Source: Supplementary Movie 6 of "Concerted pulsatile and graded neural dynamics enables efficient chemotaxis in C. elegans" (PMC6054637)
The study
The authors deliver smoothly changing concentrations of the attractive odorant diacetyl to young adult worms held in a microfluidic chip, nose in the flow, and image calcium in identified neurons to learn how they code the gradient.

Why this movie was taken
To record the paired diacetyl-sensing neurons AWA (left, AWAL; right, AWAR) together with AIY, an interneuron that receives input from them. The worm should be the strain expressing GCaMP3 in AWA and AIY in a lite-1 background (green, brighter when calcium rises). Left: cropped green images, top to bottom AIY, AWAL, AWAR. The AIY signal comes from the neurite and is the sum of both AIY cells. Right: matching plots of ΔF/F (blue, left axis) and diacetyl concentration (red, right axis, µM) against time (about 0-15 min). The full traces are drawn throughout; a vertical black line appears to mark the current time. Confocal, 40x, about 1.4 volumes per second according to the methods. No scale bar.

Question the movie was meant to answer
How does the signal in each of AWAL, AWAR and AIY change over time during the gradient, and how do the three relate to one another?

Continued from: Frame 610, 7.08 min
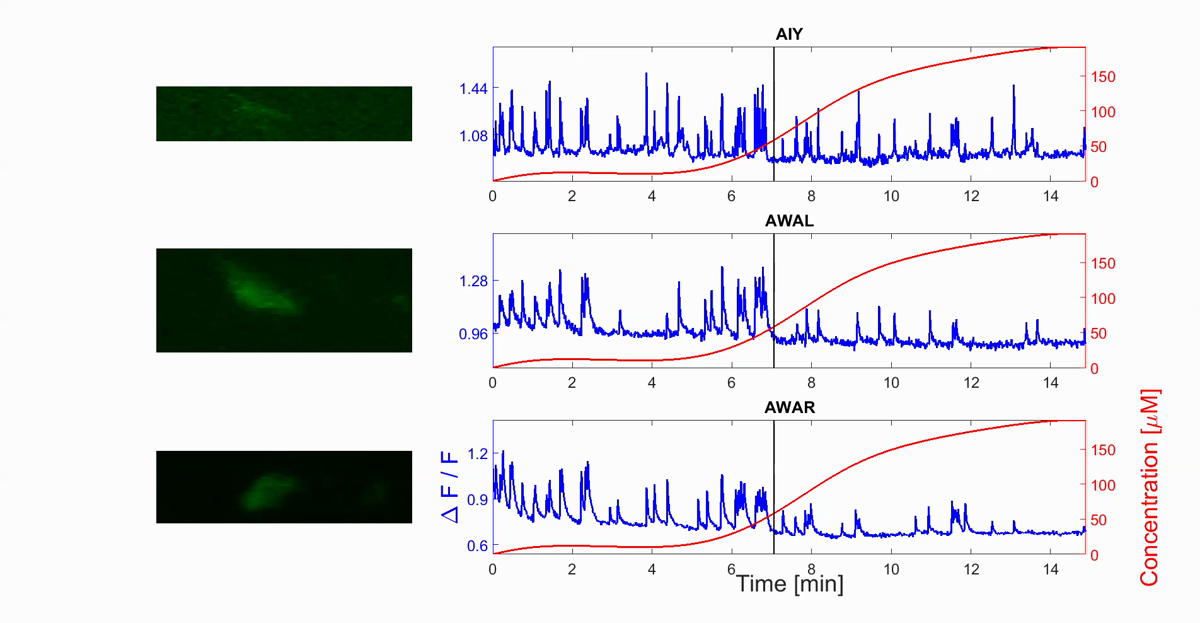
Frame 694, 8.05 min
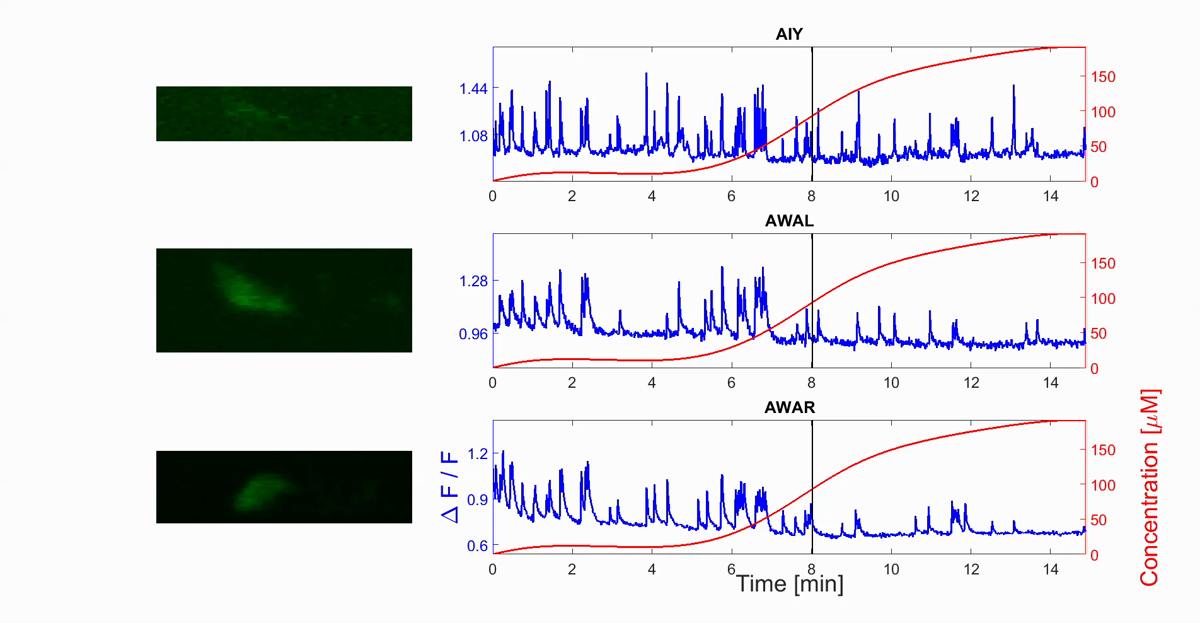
The AWA pair resumes firing after the post-burst gap, but weakly, although diacetyl is now near its steepest absolute climb, from about 60 to 92 µM. AWAR pulses alone at about 7.3 min, AWAL joins with only a small pulse near 7.6 min, and both fire near 7.9 min. AWAR then adds another peak as AWAL decays, so its cell body is still bright now. AWAL's best pulse is roughly half its earlier tallest ones, and AWAR's are reduced too.

Absolute slope therefore does not set the response by itself. The fractional rise has slowed, from about 65-70% per minute during the bursts to about 40% now, so AWA may weigh change against background. That cannot be the whole rule either: near 1.7 min both cells gave large pulses when the fractional rise was only about 11% per minute. Recent history probably matters, through adaptation to the long steep rise or calcium-channel inactivation after the bursts. Bleaching could shrink the pulses somewhat.

AIY answers AWAR's solo pulse weakly and the later events more strongly, again recovering quickly between them.

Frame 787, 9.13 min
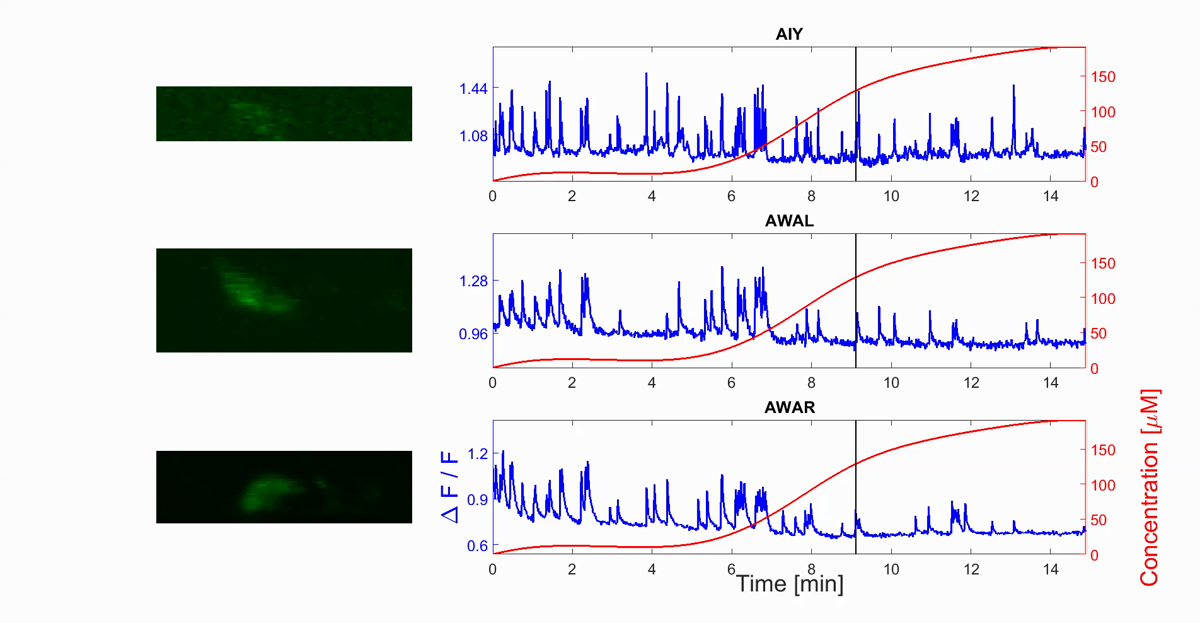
The AWA pair stays in sparse firing, with three calcium events in about a minute, although diacetyl is still climbing from about 92 to 130 µM. AWAL pulses alone near 8.2 min as AWAR finishes decaying, and AWAR gives a small solo pulse near 8.8 min. After a quiet gap AWAR is now brightening, with AWAL about 2 s behind. The fractional rise has slipped from about 40% to just over 20% per minute, so weaker relative drive could contribute, but both cells fired more often during the first rise at similar values. Adaptation built up over the long climb probably adds to it.

The alternation again suggests that each cell crosses threshold partly independently when it fires sparsely.

AIY answers AWAL's pulse clearly and AWAR's with a transient a little over half as tall. AWAR's pulse is only about half the size of the one near 7.3 min, yet AIY's response is no smaller, so AIY does not simply scale with AWAR's calcium. Its neurite is brightening with the new event. AWAR's baseline has stopped falling; reduced firing or slowing bleaching could explain this.

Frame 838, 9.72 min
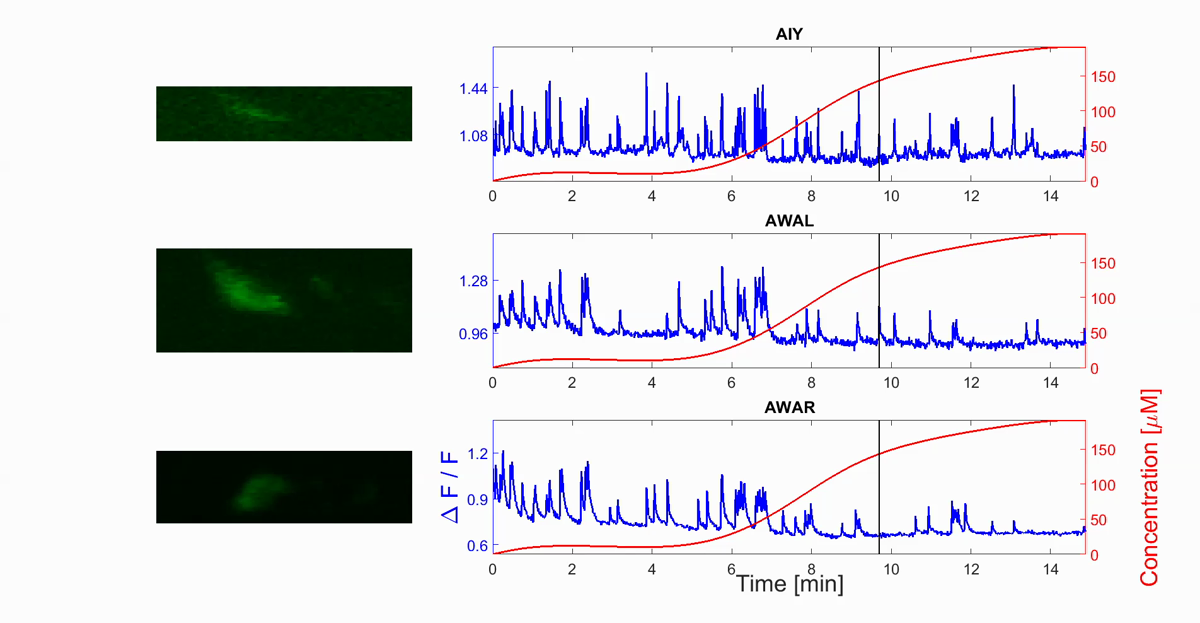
The AWA pair completes one nearly shared calcium pulse, falls silent for about half a minute, and then AWAL fires alone. AWAR peaks near 9.1 min, AWAL follows within about 2-3 s, and both fade to baseline within about 15 s. At about 9.7 min AWAL's cell body brightens sharply again while AWAR stays flat. Diacetyl is still rising, from about 130 to 143 µM, but the fractional rise is now only some 15-20% per minute. That alone cannot explain such sparse firing, because both cells pulsed about every 15-20 s near 1.5 min at much the same fractional rise. Adaptation accumulated since then is a likely difference.

AIY gives a tall transient with the shared pulse and recovers quickly, but only a modest one now, although AWAL's solo pulse is slightly larger than its shared one. AWAR's contribution to the earlier event may explain the difference, but AIY's large response to AWAR alone near 3.9 min shows that the number of active cells is not the whole rule. AIY's own state or other inputs probably also set its gain.

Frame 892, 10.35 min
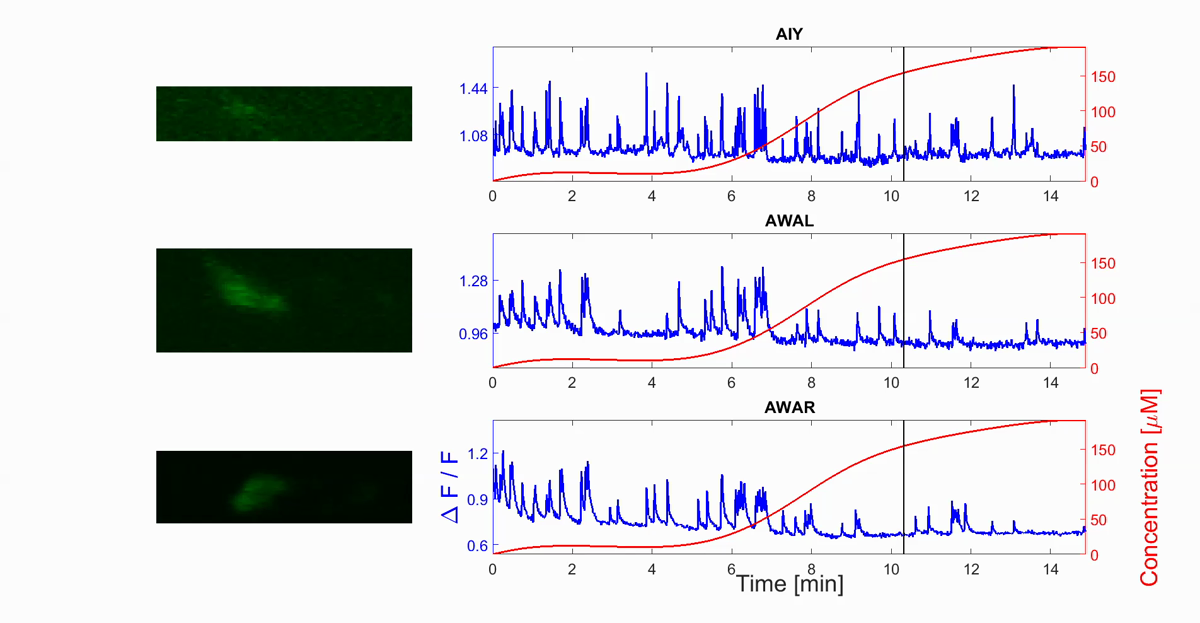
AWAL carries the response alone for now. After its 9.7 min pulse decays, it fires again at about 10.1 min, some 25 s later, with a somewhat smaller calcium pulse that fades within about 10-15 s. AWAR's cell body and trace stay at baseline throughout. Diacetyl climbs only from about 143 to 155 µM, so the fractional rise is near 13% per minute, and weak drive probably leaves each cell close to threshold.

AWAR has now been silent for over a minute while AWAL has fired twice, so brief refractoriness after a pulse cannot by itself explain which cell fires. AWAR may be adapting for longer, or its threshold may have drifted; chance remains possible with so few events.

AIY answers this second solo AWAL pulse with a clear, fast transient, at least as tall as its response to the larger pulse before. AWAL alone is thus probably enough to excite AIY, with gain still varying independently of AWAL's calcium height.

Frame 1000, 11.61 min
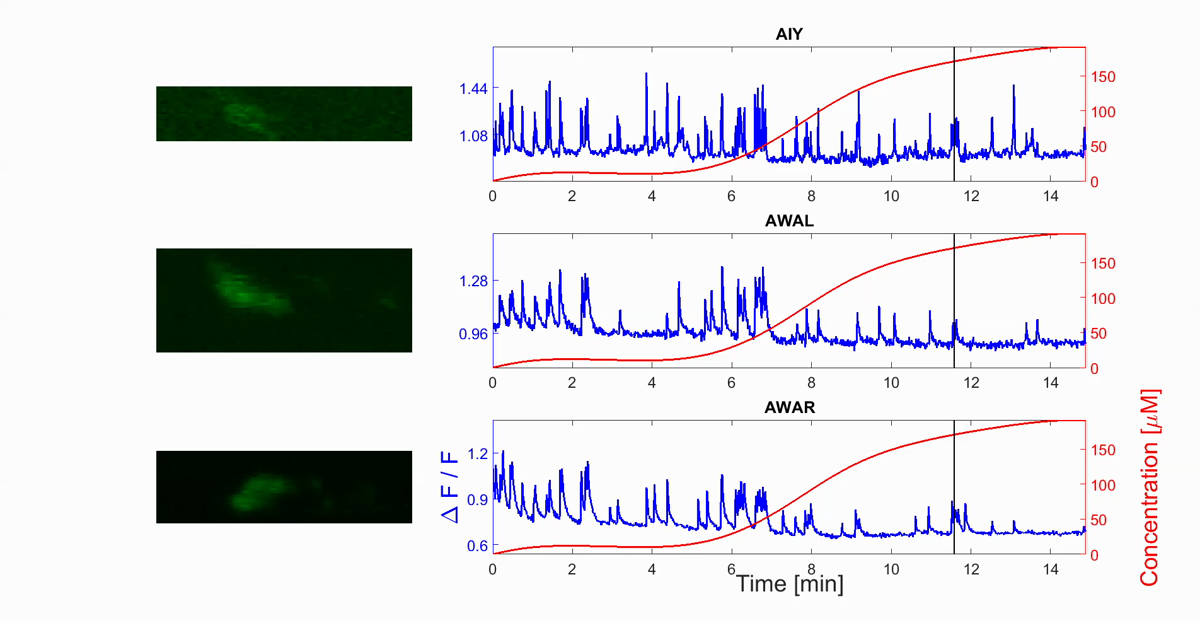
AWAR breaks its silence of more than a minute, and the pair moves from sparse firing into a new burst although diacetyl is levelling off, from about 155 to 171 µM. AWAR pulses alone near 10.6 min and both cells fire near 10.95 min. After roughly 30 s of quiet, AWAR starts a tight cluster at about 11.5 min, with AWAL joining slightly later and more weakly. Both cell bodies are bright now.

AWAR's burst contains its tallest calcium pulses since the dense bursts near 6.8 min, yet the fractional rise is now under 10% per minute. This weakens my idea that relative change alone sets firing. AWAR may have recovered from adaptation during its long rest, or chance firing may have clustered; its strong pulses also argue against bleaching or lasting channel inactivation fully explaining the earlier small ones.

AIY barely answers AWAR's solo pulse, responds clearly to the shared one, and its neurite is brightening with the burst, so its gain still varies between events.

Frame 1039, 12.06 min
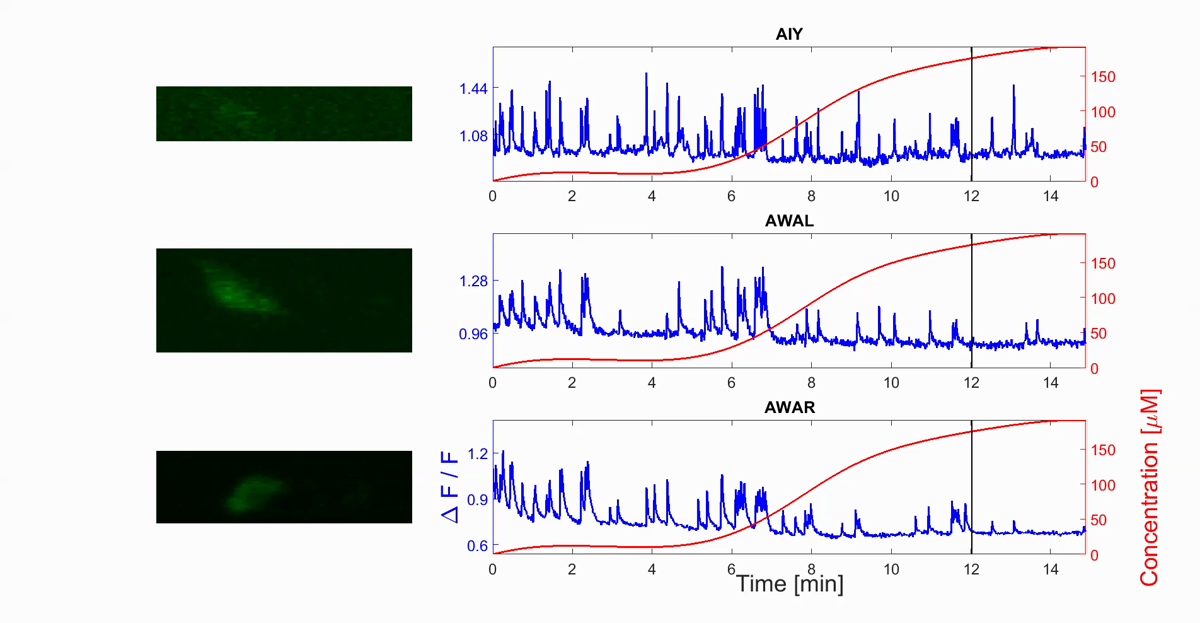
The AWA pair finishes its burst and splits again. Calcium in AWAL and AWAR falls after about 11.7 min, and AWAL stays at baseline from then on. AWAR instead fires one more pulse alone at about 11.85 min, nearly as tall as its burst peaks, and its cell body then fades over roughly 10 s. Coming this soon after a cluster, that pulse shows that AWAR is not strongly refractory here, unlike the pair after the dense bursts near 6.8 min. Diacetyl creeps only from about 171 to 176 µM, so AWAR's extra firing probably reflects its own excitability more than a change in odour.

AIY follows the shared burst with a cluster of transients and returns to baseline quickly, but gives only a small bump with AWAR's solo pulse. This resembles its weak answer to AWAR near 10.6 min and contrasts with its large ones near 4 min, so transmission from AWAR may have weakened, or AIY's state or other inputs may be limiting its response.

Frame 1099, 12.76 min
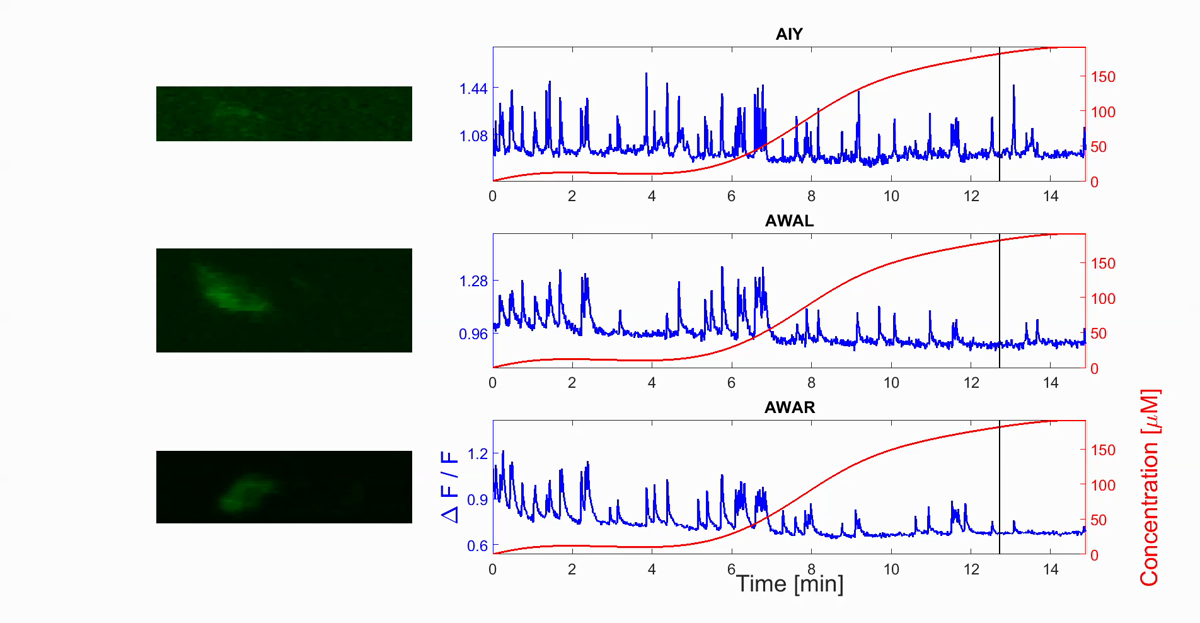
The AWA pair is nearly silent, with AWAR giving one small, brief calcium pulse at about 12.55 min while AWAL stays at baseline. Diacetyl creeps only from about 175 to 182 µM, a fractional rise near 5-6% per minute, so weak drive in adapted cells probably leaves both mostly below threshold. AWAR had rested for about 40 s yet its pulse is under half the height of its previous one, so rest alone does not restore a full-sized response.

AIY nevertheless gives a clear, fast transient with this small pulse, much larger than its answer to AWAR's taller pulse near 11.85 min. This weakens my suggestion that transmission from AWAR had weakened lastingly; AIY's state or another input more likely changed its gain. AWAR's cell-body calcium may also poorly report calcium at its synapses, and because other sensory neurons feed AIY, coincidence with AWAR does not prove that AWAR was the sole driver.

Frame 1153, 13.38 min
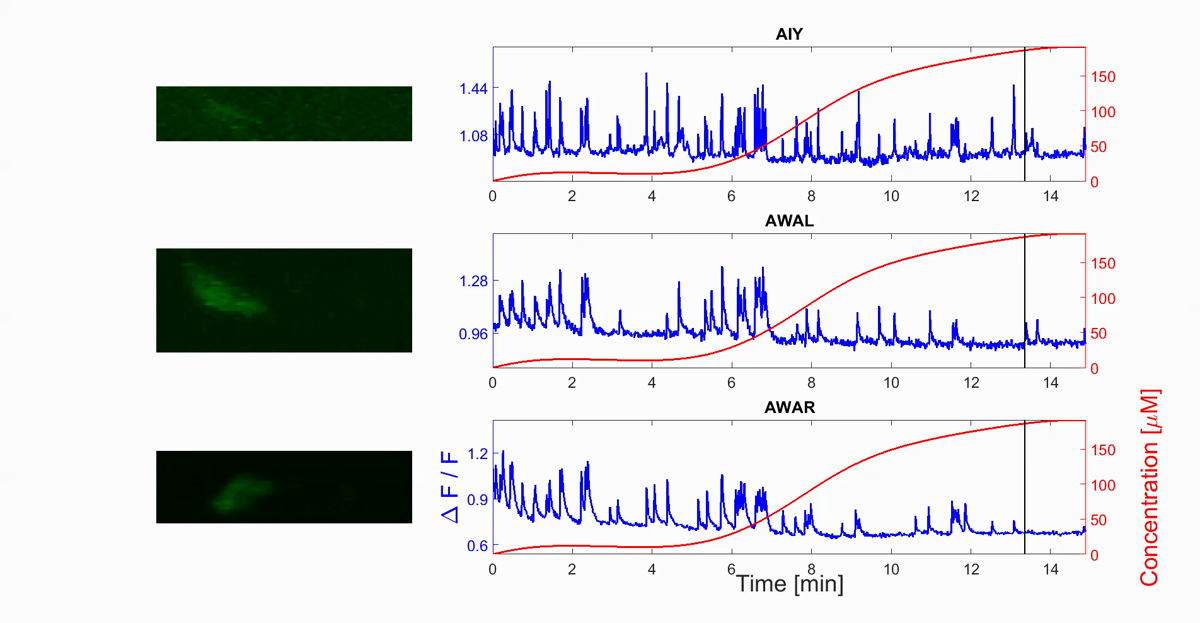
Firing stays sparse but changes hands: AWAR gives one small solo pulse at about 13.1 min, and AWAL, silent since its burst ended near 11.7 min, is now starting a pulse while AWAR rests at baseline. Diacetyl creeps only from about 183 to 187 µM, a fractional rise of some 3-4% per minute, so no visible change in odour explains AWAL's return. Recovery during its long rest, or chance firing near threshold, is more likely, and occasional pulses evidently persist with very weak drive.

AIY answers AWAR's small pulse with its tallest transient since the dense bursts near 6.8 min, then recovers within seconds. AWAR's pulse is only about as large as the one near 12.55 min, so AIY's output is again mismatched to AWAR's cell-body calcium. A large response this late argues against lasting synaptic depression or bleaching limiting AIY. Its changing excitability or coincident input from other neurons probably amplified this event.

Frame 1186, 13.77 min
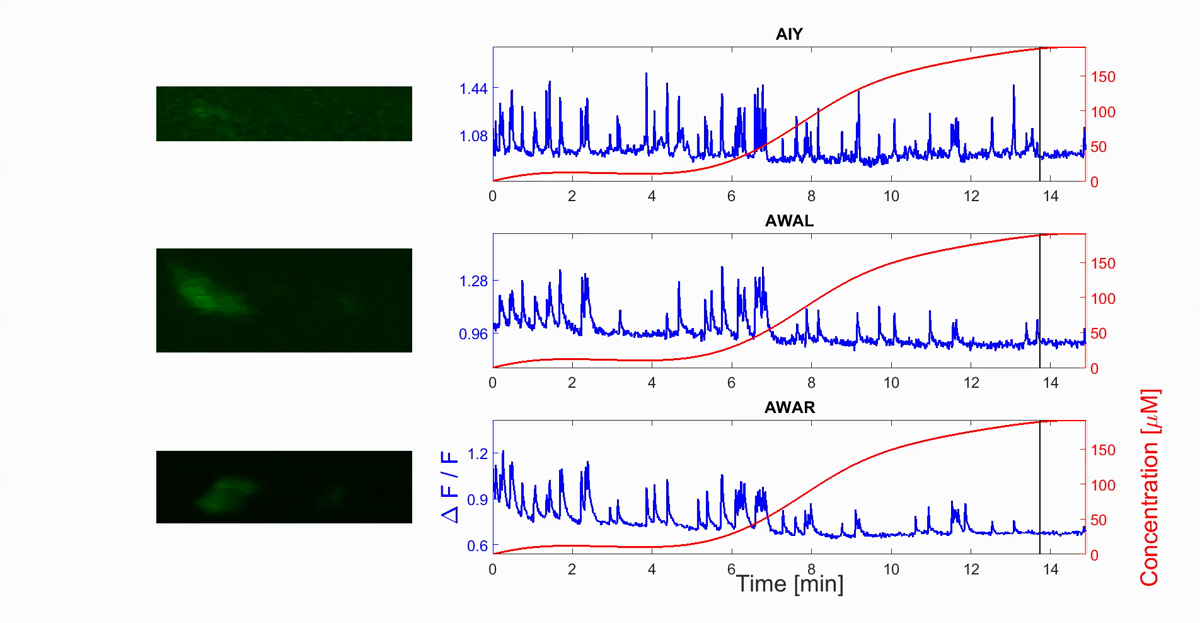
AWAL holds the activity alone, firing twice about 15-20 s apart while AWAR stays flat and silent. Its calcium pulse at about 13.4 min decays within roughly 10 s, and another of similar or slightly greater height follows near 13.7 min, with its cell body brightening and now fading. That spacing matches the early firing during the first rise, yet diacetyl has gained only a few micromolar and is almost level near 190 µM. Closely paired firing at so weak a drive suggests that AWAL's own excitability, perhaps briefly raised after its long rest, sets the timing more than any odour change; chance remains possible.

AIY answers the first pulse modestly but does not then recover cleanly. Its calcium climbs for about 8 s to a slightly taller, broader peak near 13.55 min, when neither AWA cell shows a new pulse, then drops and responds only weakly to AWAL's second pulse. Like the slow AIY swell near 4.2 min, this rise suggests that other inputs, or AIY's own dynamics, can drive it, though AWAL's lingering calcium might still have been releasing transmitter. AIY may then be less responsive for several seconds.

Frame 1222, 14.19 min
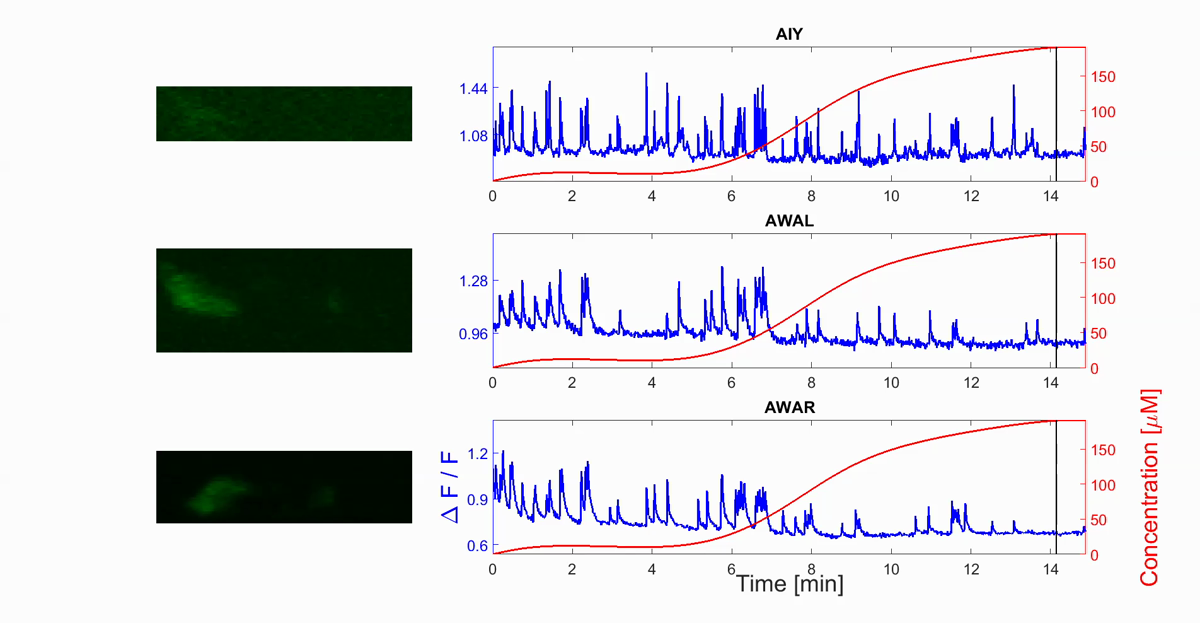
The AWA pair falls silent as diacetyl reaches its plateau near 190 µM, the highest level of the recording. AWAL's calcium finishes decaying from its last pulse and stays at baseline, AWAR remains flat, now silent for about a minute, and the AIY neurite shows no transient. The most concentrated odour thus coincides with no firing, so a high concentration alone does not keep AWA active, probably because the cells adapt. Receptor saturation is a weaker explanation, because AWA in other worms of this study gives near full-sized pulses at about 190 µM and even 470 µM while the odour is still rising. A gap of under half a minute could also be chance, since similar pauses occurred while the odour was rising.

AIY's quiet fits the loss of AWA drive and shows that its other inputs are not evoking transients at the moment. AWAR's baseline is steady rather than falling, so bleaching is unlikely to be hiding pulses.

